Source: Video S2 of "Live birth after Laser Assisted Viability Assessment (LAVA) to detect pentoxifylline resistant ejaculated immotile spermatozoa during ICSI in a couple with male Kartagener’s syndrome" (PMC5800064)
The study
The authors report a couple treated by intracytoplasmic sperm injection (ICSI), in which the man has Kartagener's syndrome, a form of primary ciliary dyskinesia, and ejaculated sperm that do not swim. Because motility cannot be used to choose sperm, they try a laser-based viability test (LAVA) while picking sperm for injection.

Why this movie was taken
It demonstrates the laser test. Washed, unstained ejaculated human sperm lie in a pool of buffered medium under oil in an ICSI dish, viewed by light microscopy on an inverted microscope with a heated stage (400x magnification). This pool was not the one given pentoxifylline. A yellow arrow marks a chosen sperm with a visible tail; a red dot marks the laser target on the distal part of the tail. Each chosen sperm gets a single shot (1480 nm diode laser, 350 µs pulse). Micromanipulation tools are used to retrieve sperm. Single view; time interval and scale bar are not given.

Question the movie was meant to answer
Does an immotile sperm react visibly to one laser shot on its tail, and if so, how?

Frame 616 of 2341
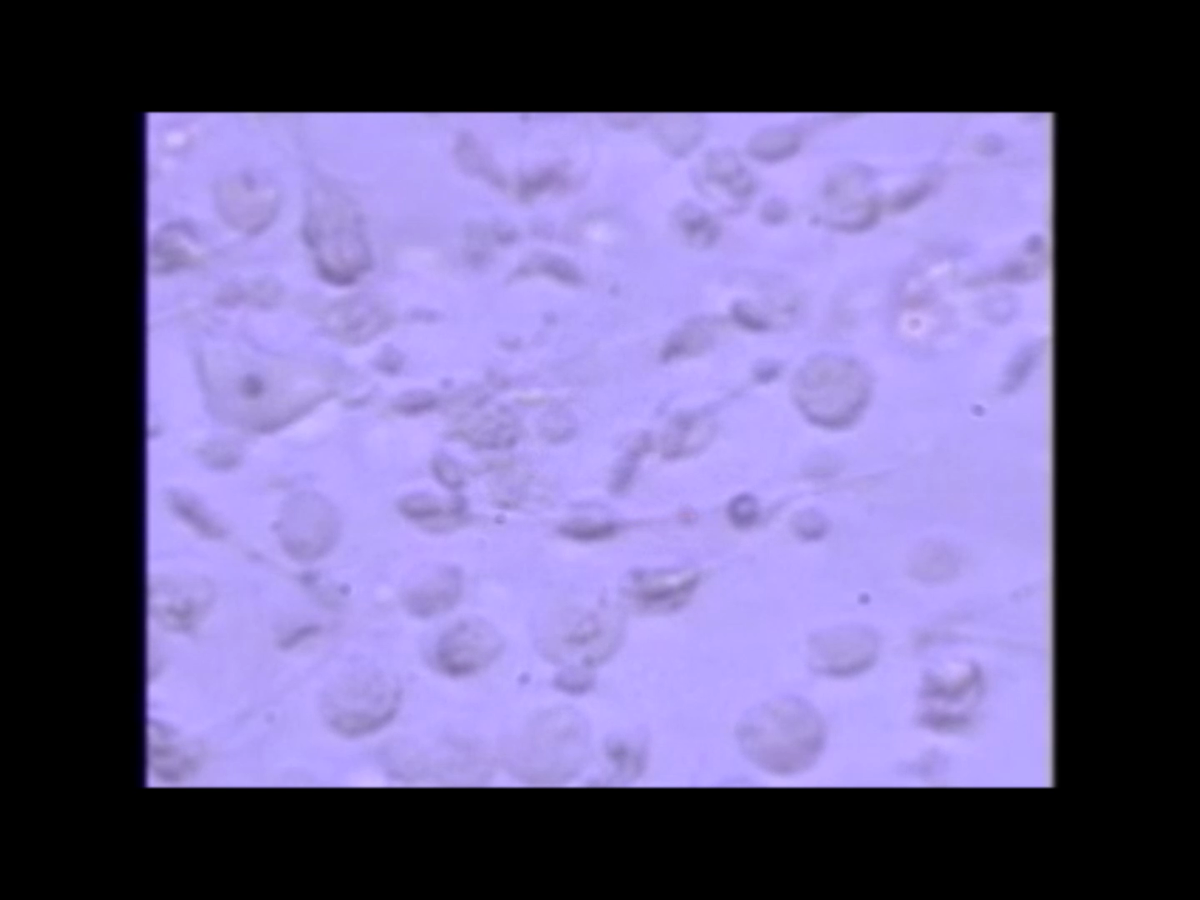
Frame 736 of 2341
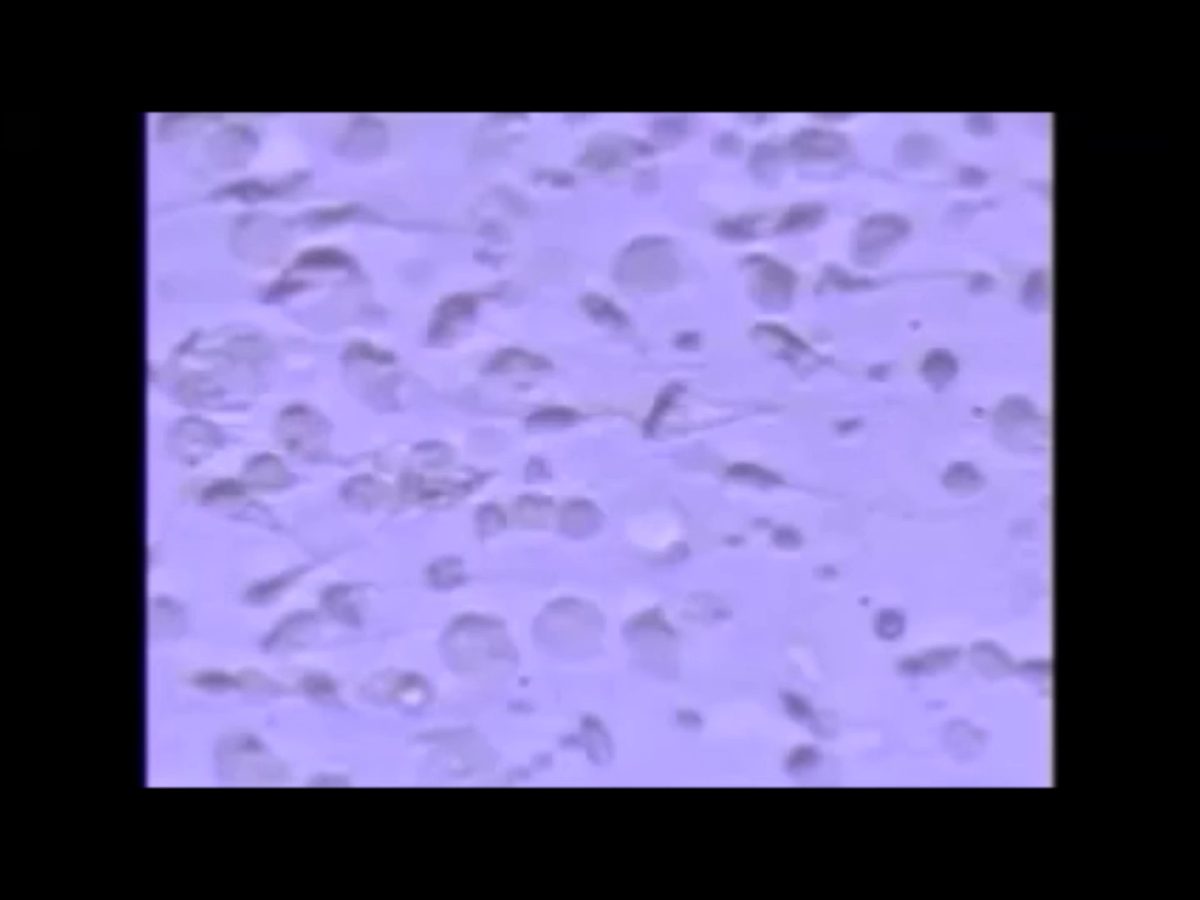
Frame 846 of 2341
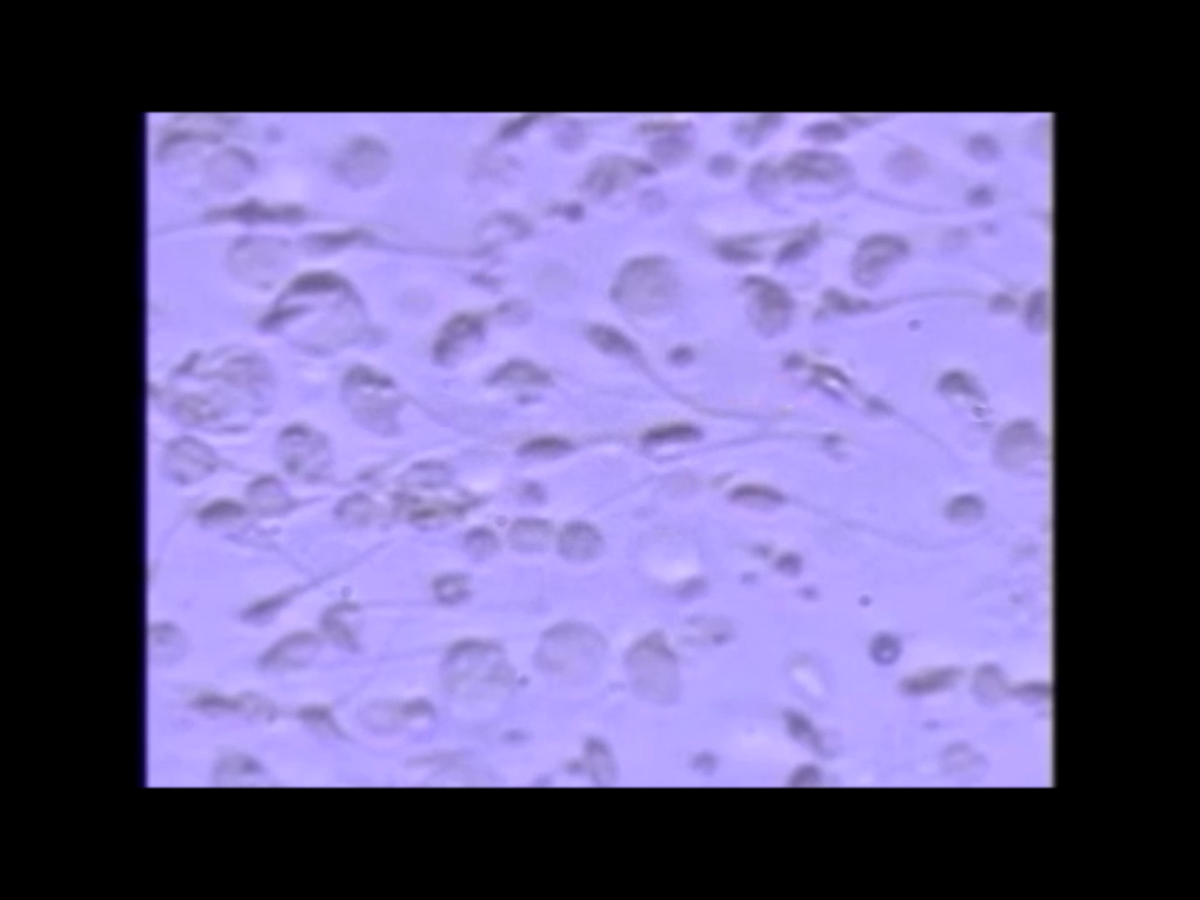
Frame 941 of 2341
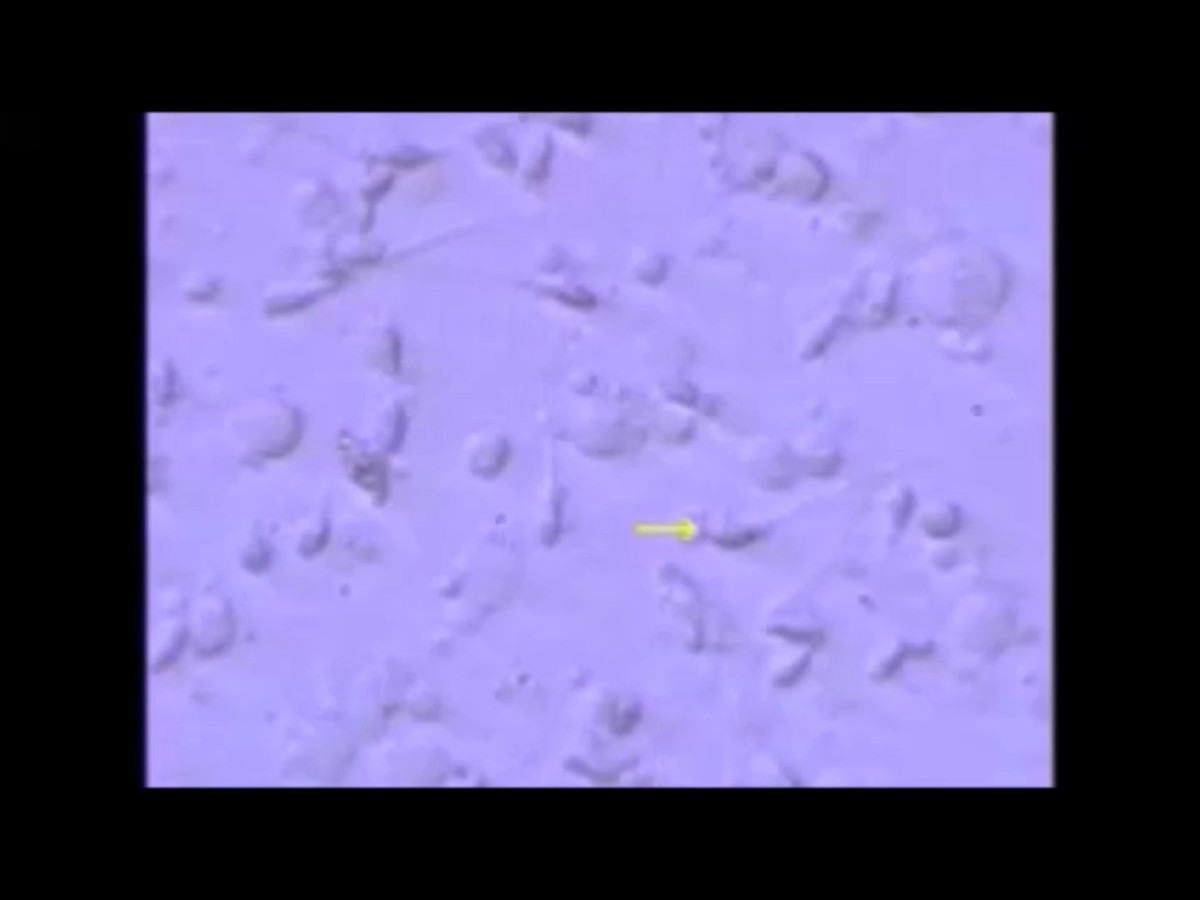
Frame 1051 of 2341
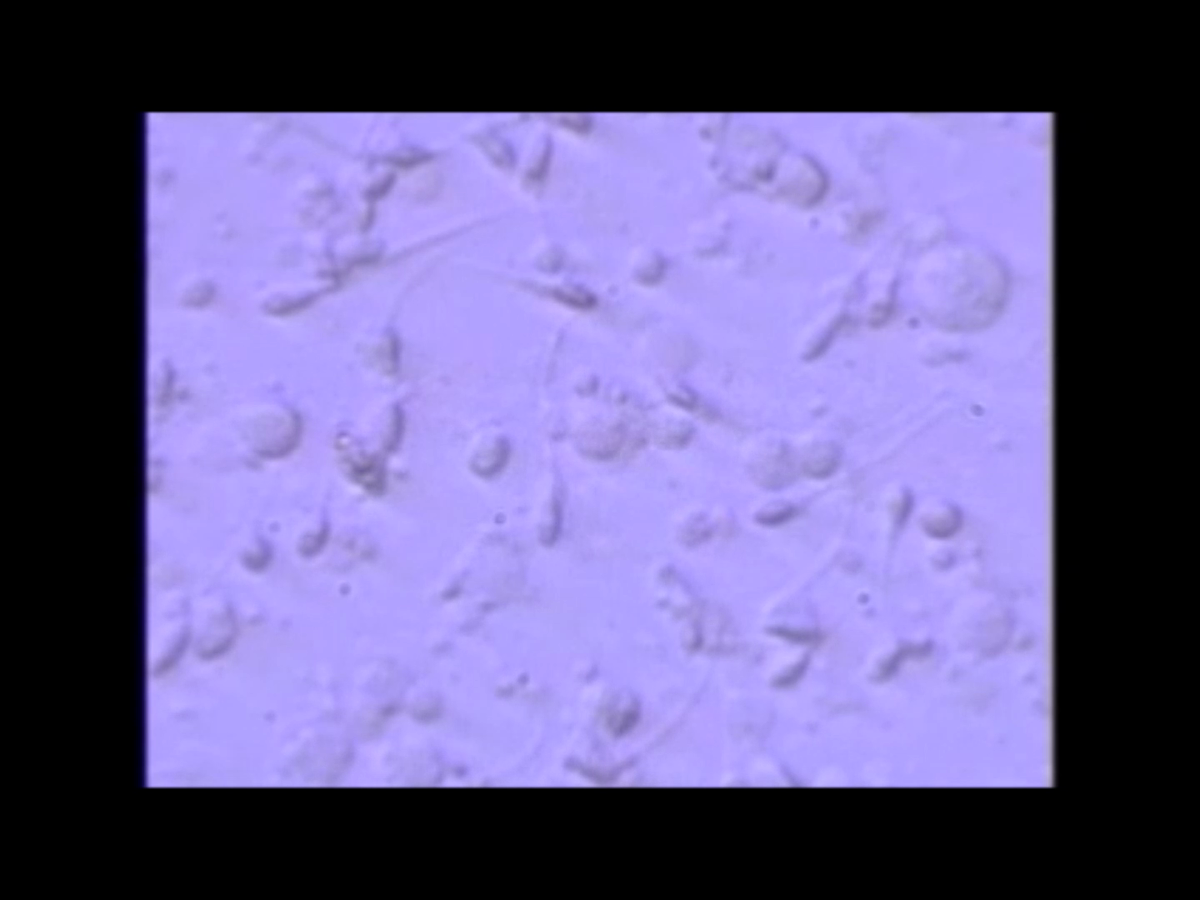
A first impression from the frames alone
An untargeted sperm begins turning when another sperm is shot. An unmarked sperm, still until then, starts to pivot as the target appears on the tested sperm and keeps turning from steep to nearly flat, while most other cells hold position. Its tail lies in the same tangle of strands, so it may be mechanically coupled, reached by the heat, or moved by a local current. If its own tail was heated, this could be a second viability response; if it was only pulled, it shows that movement after a shot can be false evidence of life. Its continued turning argues against one brief jolt.

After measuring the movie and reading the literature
Laser test on one sperm turns its neighbour
In one of the laser tests in this movie, an untested sperm lying in the same tangle of tails began to turn at the moment another sperm was shot and kept turning until the clip ended, for a reason the movie cannot settle.

The laser test asks whether a motionless sperm is alive: shoot the tail tip and look for curling. The source paper also accepts a sudden movement of the head. The first reader saw an untargeted sperm turn when another was shot. That event is real, but it is one sperm at one shot.

Before the shot the bystander head lay at 59° with a scatter of 0.7°, and a shift of the whole field did not turn it. Between sampled frames 785 and 789, which show the laser dot, it turned 10.6°. It reached 37° by frame 797 and then turned at a steady 0.64° per frame to 8° when the clip was cut. Other sperm heads changed by only a few degrees, and the targeted head moved in the same interval. Refocusing, stage drift and an earlier start are excluded to the resolution of every fourth frame.

How unusual is it? Under one fixed rule, 2 of 198 tracked objects turned across 15 detected shots: this sperm and a round cell at another shot. In shot-free windows none of 150 turned at the midpoint; one passed through a last-frame jump. These numbers are too small to prove a rate difference. The rule also picked out, unprompted, a tested sperm turning as its arrow vanished, so it finds real turns.

The cause is not settled. A strand runs from the bystander head to a crossing with the targeted tail about 45 px from the laser spot, and that crossing is not visible after the shot. The sperm lack dynein arms, so beating is unlikely. I favour tension in crossed tails levering the head round. The test of that idea was not supportive: strand and head share a slow trend, but their frame-to-frame changes do not agree, and the strand barely moved while the head turned fastest. Two rivals stay open. The bystander's own tail may have been heated, although a published series saw no change when the beam missed the target. Or a local push may have freed the head: cells near the target moved outward, and at another shot a cell tilted and sprang back. I could not identify the bystander's own tail.

The source paper does not mention bystanders, and its opened figures do not show the laser test. No paper I opened describes one. What is left as new is modest: one untargeted sperm moved at a shot, so head movement in a tangled field deserves caution. Shots beside isolated and crossed tails, with tracer beads and viability stain, would decide.

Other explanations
1. Second laser response: its own tail, or the strand touching it, was heated (about 25%). For: a strand passes about 45 px from the target, roughly 3-4 µm if a head is about 5 µm (my assumption). Against: no coiling of this sperm seen; PMC5703581 reports no shape change when the beam missed the on-screen target zone.
2. Local flow, pressure or bubble push (about 20%). For: two cells near the target moved outward at the shot, control strands moved about 4 px by frame 797, and at shot 445 a bystander cell tilted and sprang back. A push could also release a head that then relaxes. Against: the lower sperm, nearer the target, hardly turned; the pivot lasted 60 frames.
3. Coincidental drift (about 8%). For: a single event. Against: flat baseline, step in the shot interval, 0 of 150 tracks in shot-free windows turned at the midpoint.
4. Stage, focus or compression artefact (about 2%). Against: neighbours keep their angles, the earlier field shift caused no turn.

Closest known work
Nearest: PMC5800064 (source, opened): same test and movie, uses head displacement as a sign of life. New here: one untargeted sperm whose head turns at a shot.
- PMC5703581 (opened, passages): end-piece hits coiled 94% of tails; principal-piece hits bent 8%; no change if the beam missed the target zone or hit head or mid piece. Only the struck sperm is described in the passages read.
- PMC10589983 (opened, review, passages): calls tail curling the sign of viability and the method not standardised; no bystander effect found.
- PMC10728578, PMC8507098, PMC5604404 (opened, passages): curling scored; no mention of neighbouring or entangled sperm found.
- Aktan et al., the original laser test, not opened; known only through these papers.

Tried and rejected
- Strand-drives-head test: agrees in trend (r = 0.95), fails in frame-to-frame changes (r = -0.30) and in the fast phase; a lower strand gives r = -0.58 for level and 0.65 for changes, and control strands up to -0.62 for level. Coupling probability lowered from 65% to 45%.
- Looser scan: turns over 15° within 300 px, 1 of 60 tracks before shots and 6 of 66 after, contaminated by targeted sperm and segmentation errors; not used.
- First scan lost all tracks in clips 889 and 1101. The strict scan still misses objects that change shape, such as the round cell near the target, so its counts are lower bounds.
- Video S1 null: 95th percentile of apparent turning 15-23° over 60 frames at lower magnification, largely noise; it warns against trusting net angle without the onset.
- Optical flow under-measured the pivot.
- The red-dot detector missed at least one shot (near 1533-1537) because only every 4th frame is kept, so 15 is a minimum.

